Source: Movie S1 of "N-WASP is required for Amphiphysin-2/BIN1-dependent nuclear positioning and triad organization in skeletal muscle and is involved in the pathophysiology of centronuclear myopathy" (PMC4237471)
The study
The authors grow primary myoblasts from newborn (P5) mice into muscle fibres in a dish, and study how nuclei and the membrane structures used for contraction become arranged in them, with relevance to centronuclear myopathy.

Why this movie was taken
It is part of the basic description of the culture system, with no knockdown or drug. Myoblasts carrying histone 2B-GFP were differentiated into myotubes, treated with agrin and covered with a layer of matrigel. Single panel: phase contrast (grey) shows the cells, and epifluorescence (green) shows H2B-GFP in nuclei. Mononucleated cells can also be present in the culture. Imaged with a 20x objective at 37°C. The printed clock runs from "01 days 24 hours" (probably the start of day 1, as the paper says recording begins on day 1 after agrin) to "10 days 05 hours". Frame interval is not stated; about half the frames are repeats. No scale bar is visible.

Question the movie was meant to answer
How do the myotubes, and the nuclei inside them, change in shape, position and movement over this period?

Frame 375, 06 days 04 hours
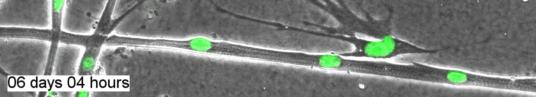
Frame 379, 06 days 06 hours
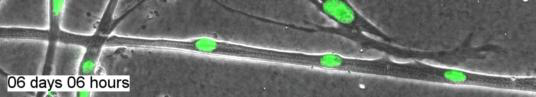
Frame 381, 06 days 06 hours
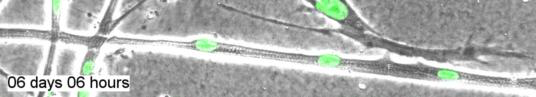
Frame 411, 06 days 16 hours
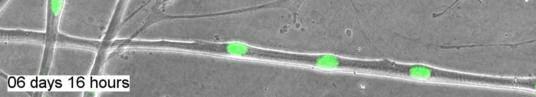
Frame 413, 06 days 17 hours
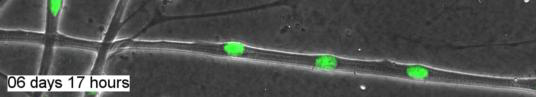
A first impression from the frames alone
A nucleus that had run many lengths settles under a border notch left near a former cell contact and stays for more than two days. Seen: the branched cell touches and scallops the fibre border on day 6 (04-12 h). Most of the scalloping smooths, but one notch remains between the middle and leading nuclei of that time. The nucleus on the tip side of the notch, the long-distance runner of days 4-6, drifts back to it. From about day 7, 20 h to the end it stays within roughly one nuclear length of the notch, while other nuclei shuttle or oscillate. A second nucleus later stops beside it. Known: nuclei are anchored beneath acetylcholine receptor clusters, and agrin induces such clusters. Inference: the notch may mark a specialised membrane or cytoskeletal domain that captures nuclei, perhaps set up by cell contact. The notes describe the notch mainly as a fixed landmark and the anchor as one possible cause of pairing; the link to the earlier contact and the single-nucleus capture before pairing is not made there. It is one site in one fibre.

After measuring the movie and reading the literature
Nucleus came first; the lasting notch formed later
In one muscle fibre, a nucleus that had travelled far did settle at one spot for more than two days, but the notches left nearby by an earlier cell contact had already smoothed away, and the lasting notch rose over the nucleus only when other cells crossed there.

On day 6 a branched mononucleated cell crept along a cultured muscle fibre and left two notches in its border. The first reader proposed that one notch survived, and that a far-travelling nucleus came back and was captured beneath it. The tests that could prove capture (receptor staining, cultures without agrin or without mononucleated cells, more fibres) cannot be run: this is one nucleus in one fibre.

Half of the observation holds. The settled nucleus is the traveller of days 4-6. From 7 d 2 h to the end it stays within one nuclear length of its final place, and on days 8-9 it is steadier than its two neighbours.

The link to the old contact fails. Both day-6 notches flattened; the nearer fell from 3.7 px above its surroundings to about zero by 7 d 2 h. Close-ups then show a smooth border with a rounded swelling over the nucleus, which travelled with it. The border rose again at 7 d 6 h, from 2.8 to 5.5 px, as another mononucleated cell crossed over the nucleus. The nucleus was not caught suddenly: its drift faded from 2.3 px/h to zero over about two days.

Of two nuclei that came under a tall later notch, one stayed. The middle nucleus left, and earlier it had rested for about 21 h with no notch.

Three results point the other way. The final site lies within about 10 px of an old notch. The swelling at f441-451 is somewhat larger than a bare nuclear bulge (2.9 against 1.0-2.0 px), so a trace of the old notch may remain. And the settled nucleus is unusually steady. An invisible mark therefore cannot be excluded.

The simplest account is that the nucleus slowed and docked at the edge as the fibre matured, while passing cells scalloped the border above it. The order of events is measured; the cause of slowing and of the notch is untested. I also tested whether cells prefer to touch over nuclei: 48% of contact frames against 34% by chance, five passes, not convincing. Nor did two passes over the runner stop its drift at once.

The paper already shows this nucleus: the Fig 1A arrowhead follows it through days 5-10 as the example of a nucleus going to the periphery, and the text says that movement decreases and that mononucleated cells sometimes touch the fibres. Fig S1 adds no notch or dwell analysis. Pauses in similar cultures and positioning near true junctions are described elsewhere. Little is left as new.

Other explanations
A. Capture by a domain set up at the day-6 contact (first reader). For: final site within about 10 px of a day-6 notch; a small residue may remain in the swelling at f441-451. Against: 2 of 2 notches flattened by f439; slowing was gradual; the nucleus lingered near x=412 (f415-433) by the other, fading notch and then left; the middle nucleus kept within 11.5 px for 20.7 h (f373-435) with no notch, only its own bulge. An invisible mark outlasting the notch cannot be excluded. About 5%.

B. Later contacts or the late notch help hold the nucleus. For: drift is about zero once the notch is tall. Against: slowing began earlier; passes over the runner did not stop it (4 h drift -5.7 px before and -7.1 px after f471; -6.2 and -2.6 px around f485; runner position partly interpolated); the middle nucleus left a comparable notch. About 10%.

C. Agrin-induced receptor cluster anchoring the nucleus, unrelated to contact. Known biology, but no receptor stain here. About 10%.

D. Drift or focus artefact: excluded for x by the fixed speck.

Needed tests that cannot be run: receptor, nesprin or rapsyn staining at the site, cultures without agrin or without mononucleated cells, and many fibres.

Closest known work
Nearest opened: PMC4237471, same movie and nucleus; reports settling at the periphery, not a notch or contact link. PMC13518885 (opened, passages): agrin/Matrigel-cultured mouse myofibres; myonuclei alternate movement and pauses (control pauses about 2.5-5 h per day); no contact or notch analysis. PMC6221937 (opened, passages): Drosophila myonuclei hold special positions near neuromuscular and myotendinous junctions and are likely anchored; true junctions, not passing contacts. PMC3859928 (opened, passages): review citing Englander & Rubin 1987 for nuclei moving to the neuromuscular junction and staying in clusters of 3-8. Englander & Rubin (PMC2117039), the closest primary work by title, could not be opened. PMC5496623 (search abstract only): nesprin 1 alpha2 in nuclear positioning. My searches found no report of a passing mononucleated-cell contact fixing a myonucleus. Left as new: only the descriptive order of events in one fibre.

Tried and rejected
A first automatic track of the runner failed and was redone with seed positions. That the runner was really the middle nucleus: rejected by tracking at every decoded frame. Stage drift as the cause of co-movement: rejected for x. The r=0.96 between bump centroid and nucleus is not counted for anchoring, since a nuclear bulge alone gives it. The border tracer detects known small swellings (1.7 px over the runner at f351-365, 2.0 px over the middle nucleus). The bulge measure for the middle nucleus after about f580 is invalid because its flank overlaps the runner's notch (-3.35 px) and is not used. Preferential cell contact over nuclei: tested, not shown.

